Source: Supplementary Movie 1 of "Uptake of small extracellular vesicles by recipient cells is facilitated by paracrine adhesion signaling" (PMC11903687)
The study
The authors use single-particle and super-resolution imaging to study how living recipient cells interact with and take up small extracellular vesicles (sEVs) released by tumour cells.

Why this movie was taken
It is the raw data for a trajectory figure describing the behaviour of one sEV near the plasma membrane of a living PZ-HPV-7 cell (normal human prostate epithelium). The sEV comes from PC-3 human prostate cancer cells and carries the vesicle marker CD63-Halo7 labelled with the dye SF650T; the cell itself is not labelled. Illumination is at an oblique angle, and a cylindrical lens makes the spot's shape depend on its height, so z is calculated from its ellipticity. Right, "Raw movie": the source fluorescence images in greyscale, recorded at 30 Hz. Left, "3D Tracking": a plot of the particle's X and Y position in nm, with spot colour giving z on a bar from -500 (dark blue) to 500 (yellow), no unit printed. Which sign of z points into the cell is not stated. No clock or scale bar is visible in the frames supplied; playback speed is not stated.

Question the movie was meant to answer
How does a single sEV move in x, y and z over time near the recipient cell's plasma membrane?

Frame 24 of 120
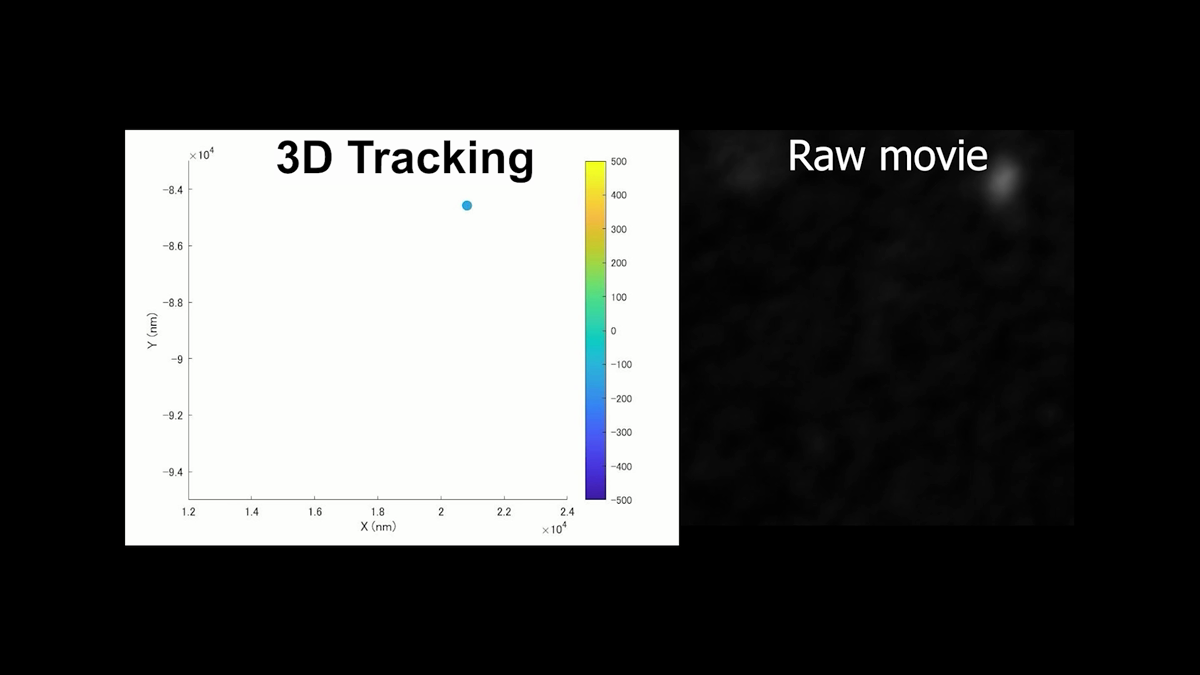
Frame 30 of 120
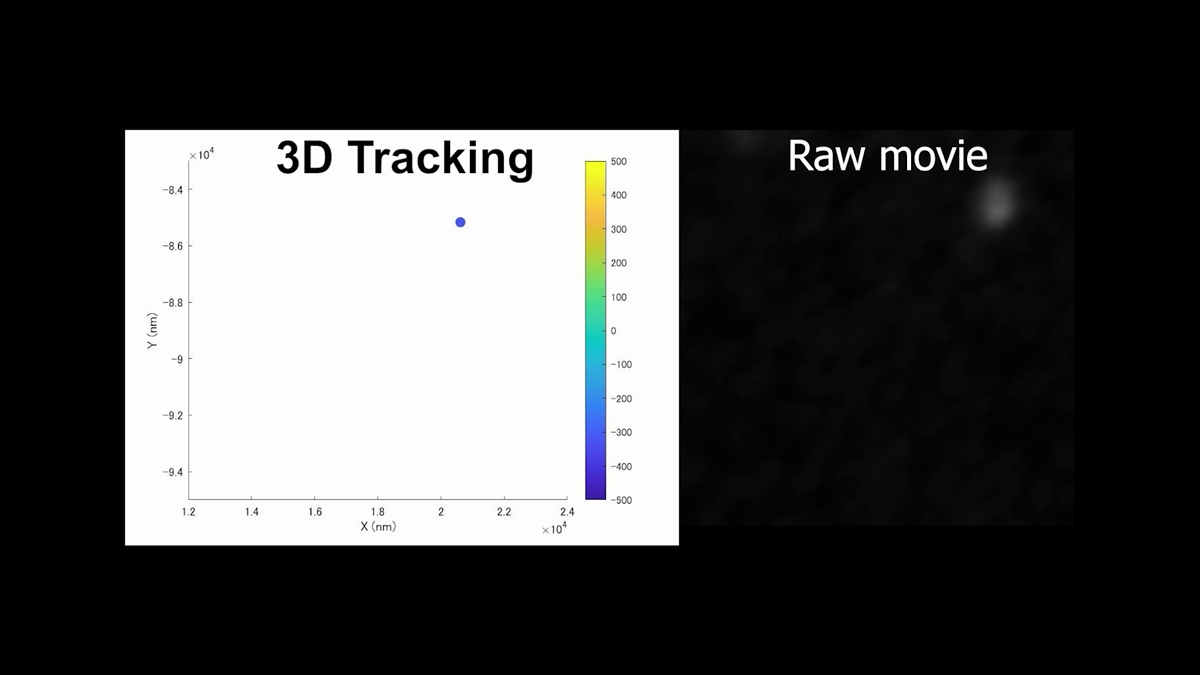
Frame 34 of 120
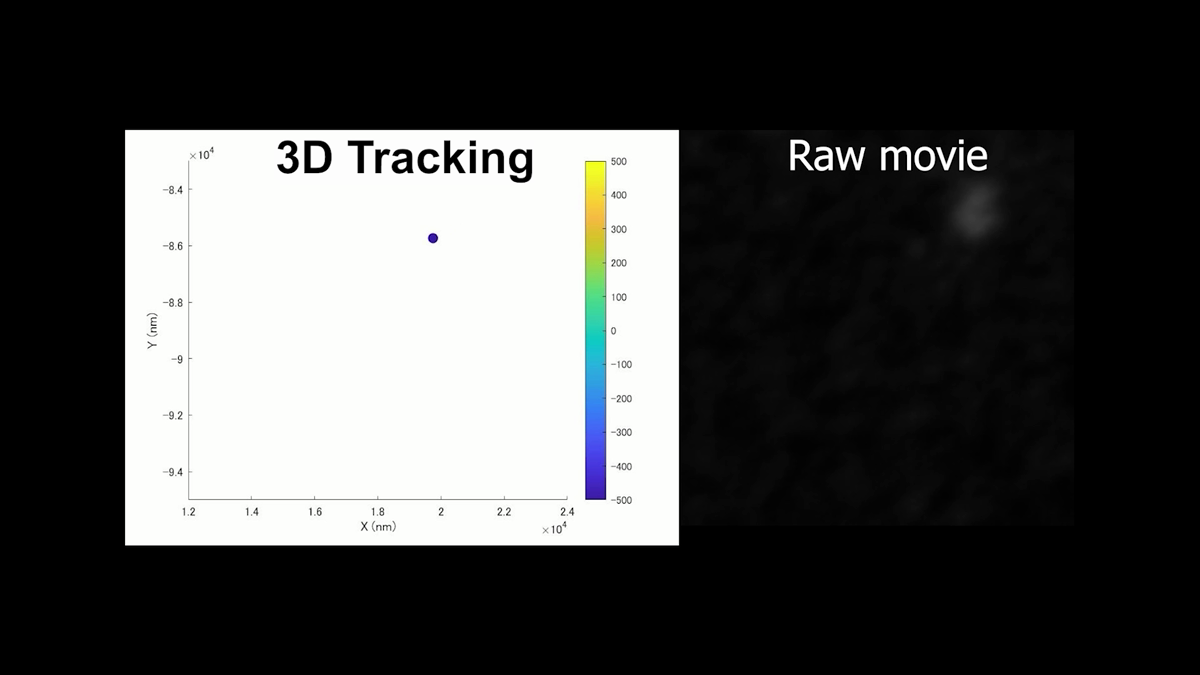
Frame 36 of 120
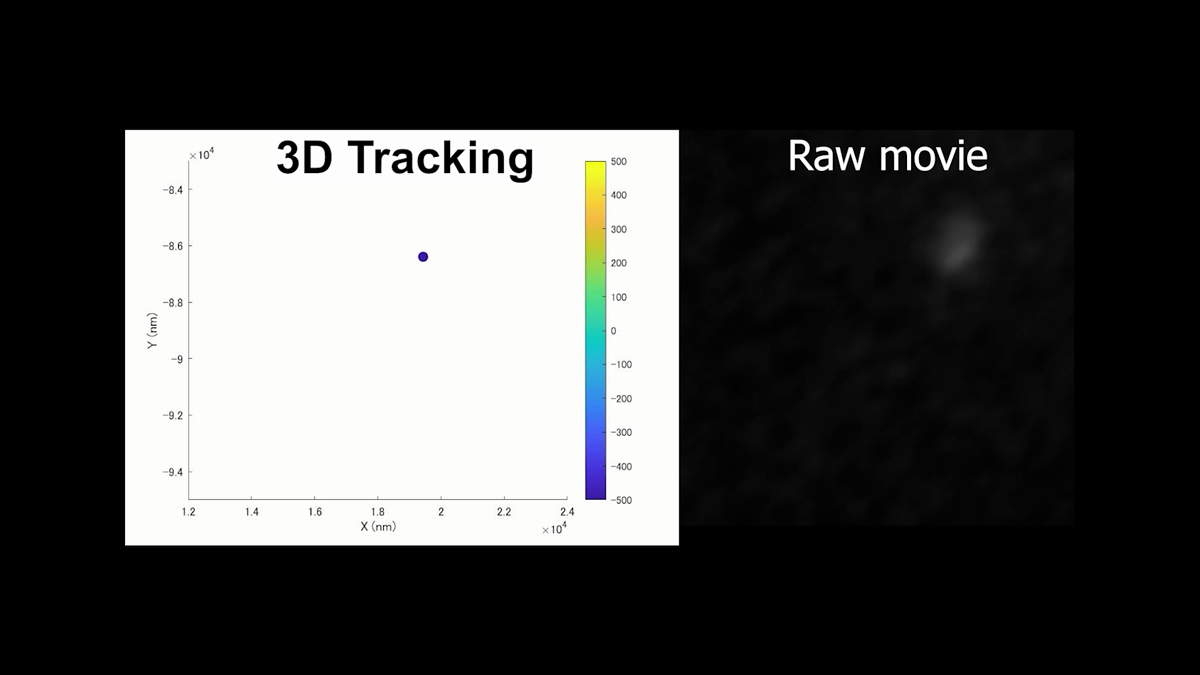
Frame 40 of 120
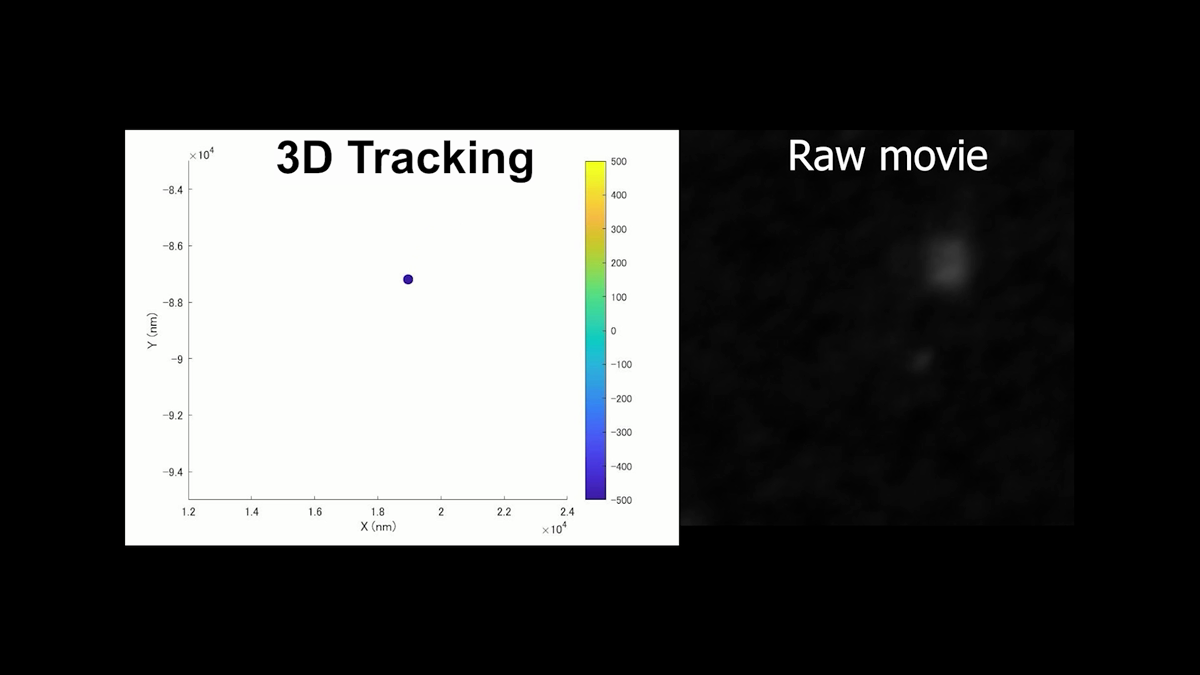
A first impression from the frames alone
Several particles drift along roughly one diagonal axis in opposite senses, and the tracked vesicle is the odd one out. The tracked vesicle goes about 10 µm toward lower x and lower y. The crossing spot and the corner haze go toward higher x and higher y, on headings that look within about 10-15 degrees of the same line. The early upper patch also leaves toward higher y. The notes treat opposite drift as a puzzle but do not point out the shared axis. A chance random walk would not align independent particles. Simple shear with height fits poorly: the crossing spot was localised once near +500 and the haze once near -500, yet both move against the tracked vesicle, which lies between. Inferred options: bidirectional guidance along a cell structure such as a process, groove or microtubule array; recirculating flow near the cell; or an ambient drift against which this vesicle is moving. Only four particles are involved, and some could be several particles.

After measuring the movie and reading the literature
Vesicles moving oppositely along roughly one diagonal
In one field of one movie, one tracked vesicle slides along a narrow straight line while two fainter, partly cut-off objects move the opposite way on roughly parallel paths; too few tracks exist to say whether a hidden cell structure guides them.

The decisive tests are missing: the cell is unlabelled, the field is cropped and there are no tracer beads. The cause of the motion is therefore untested, and the one indirect check I could make, for a visible structure under the track, came out negative.

What is well measured is one vesicle. From frame 36 to 92 it lies on a 60-degree line with a spread of 3.6 px across and 89 px along, and displacement across the line barely grows with time. None of 2000 random walks equally free in both directions was so narrow, although possible missing frames make the exact margin uncertain. A freely floating vesicle would wander sideways, so it is probably held to a line. The authors already report that sEVs 'moved linearly' and plot this path in Fig. 3b.

The claim that others share its axis is only partly supported. Of three companions, two can be measured. Both move up-right, against the vesicle, which excludes stage drift. The corner haze heads 69 degrees (61 when clear of the edge, with wide intervals). The crossing spot heads 44-55 degrees depending on the first frame used, almost wholly from three hops of 22, 54 and 85 degrees; it dims fourfold and nearly stops just as the vesicle makes its largest jump, as if time were missing. The early patch is cut off. Agreement of two headings has a 1-4% chance before allowing for having been noticed first. The paths are parallel, 115-155 px away.

A search for a background ridge found none on the vesicle's line before or during its passage, and only a weak, inconsistent one afterwards; a stronger early ridge lies to one side, and image noise has its own diagonal grain. Four other movies with ten bound vesicles show no such motion, but are not fair tests.

I therefore keep a narrow claim: 1 of 1 tracked vesicle is confined to a line, and 2 of 3 companions move oppositely within 0-17 degrees of it. Shared guidance (35%) and chance (40%) cannot be separated; flow could carry the haze. EVs moving both ways on neurites are already known, as are viruses confined to cell protrusions.

A useful by-product: the path is about 10 um in the movie plot but about 1.5 um in Fig. 3b, and spot width speaks against the latter. The movie and Fig. 3c also disagree on time, so no speed, motor or flow rate should be read from them.

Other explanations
(a) Chance alignment of 2 unrelated companions, noticed afterwards, with only the tracked vesicle guided: about 40%. For: n=2, clipped, hop headings scatter 22-85 deg. Against: 1-4% by chance before allowing for selection.
(b) Flow or recirculation acting on some faint particles: about 20%. For: the haze drifts smoothly and is defocused, like a floating particle. Against, for the tracked vesicle: no sideways diffusion; the crossing spot nearly stops after frame 78. No bead control exists. The first reader's height argument is weak, since the authors' calibration is linear over only part of the range and folds back.
(c) Stage drift: excluded by opposite motion.
(d) Missing frames or wrong linking at 75-78: could undo the crossing-spot heading; does not affect straightness of the tracked path.

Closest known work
Nearest: PMC8275823 (passages read): large astrocyte EVs move along neurites, 31% anterograde, 35% retrograde, 35% bidirectional of 84, 0.01-0.41 um/s, actin dependent. Same: EVs on a linear process moving in both senses. Differs: large EVs, neurons, process visible. Left as new here: at most one anecdotal field with small tumour sEVs on an epithelial cell, with the structure unseen.
PMC2518865 (passages read): HPV-16 on filopodia and retraction fibres, directed 2.2 um/min or nearly one-dimensional diffusion. Same: small particle confined to a line. Differs: virus; directed transport toward the cell body.
PMC9982592 (passages read): tumour sEVs in endothelial cells, slow on actin then fast on microtubules to the nucleus. Differs: no opposite parallel tracks in passages read.
PMC2789326 (abstract only): bidirectional virus transport on microtubules.
Exosome surfing on filopodia: a lead from memory; title search did not find that paper.

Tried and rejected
Stage drift (opposite senses). A first crop that missed the top of the raw panel, repeated on the full panel. Fits at frames 35, 37, 64 and the first frame-75 crossing fit failed; excluded or refitted. Direct image of a guiding structure: not found on the vesicle's line before or during its passage. Patch heading: unusable. Two single-frame faint spots (frames 40 and 79; 28 and 8 px from the line): too brief to give headings. Motor or flow speed: rejected, because time and length scales conflict.

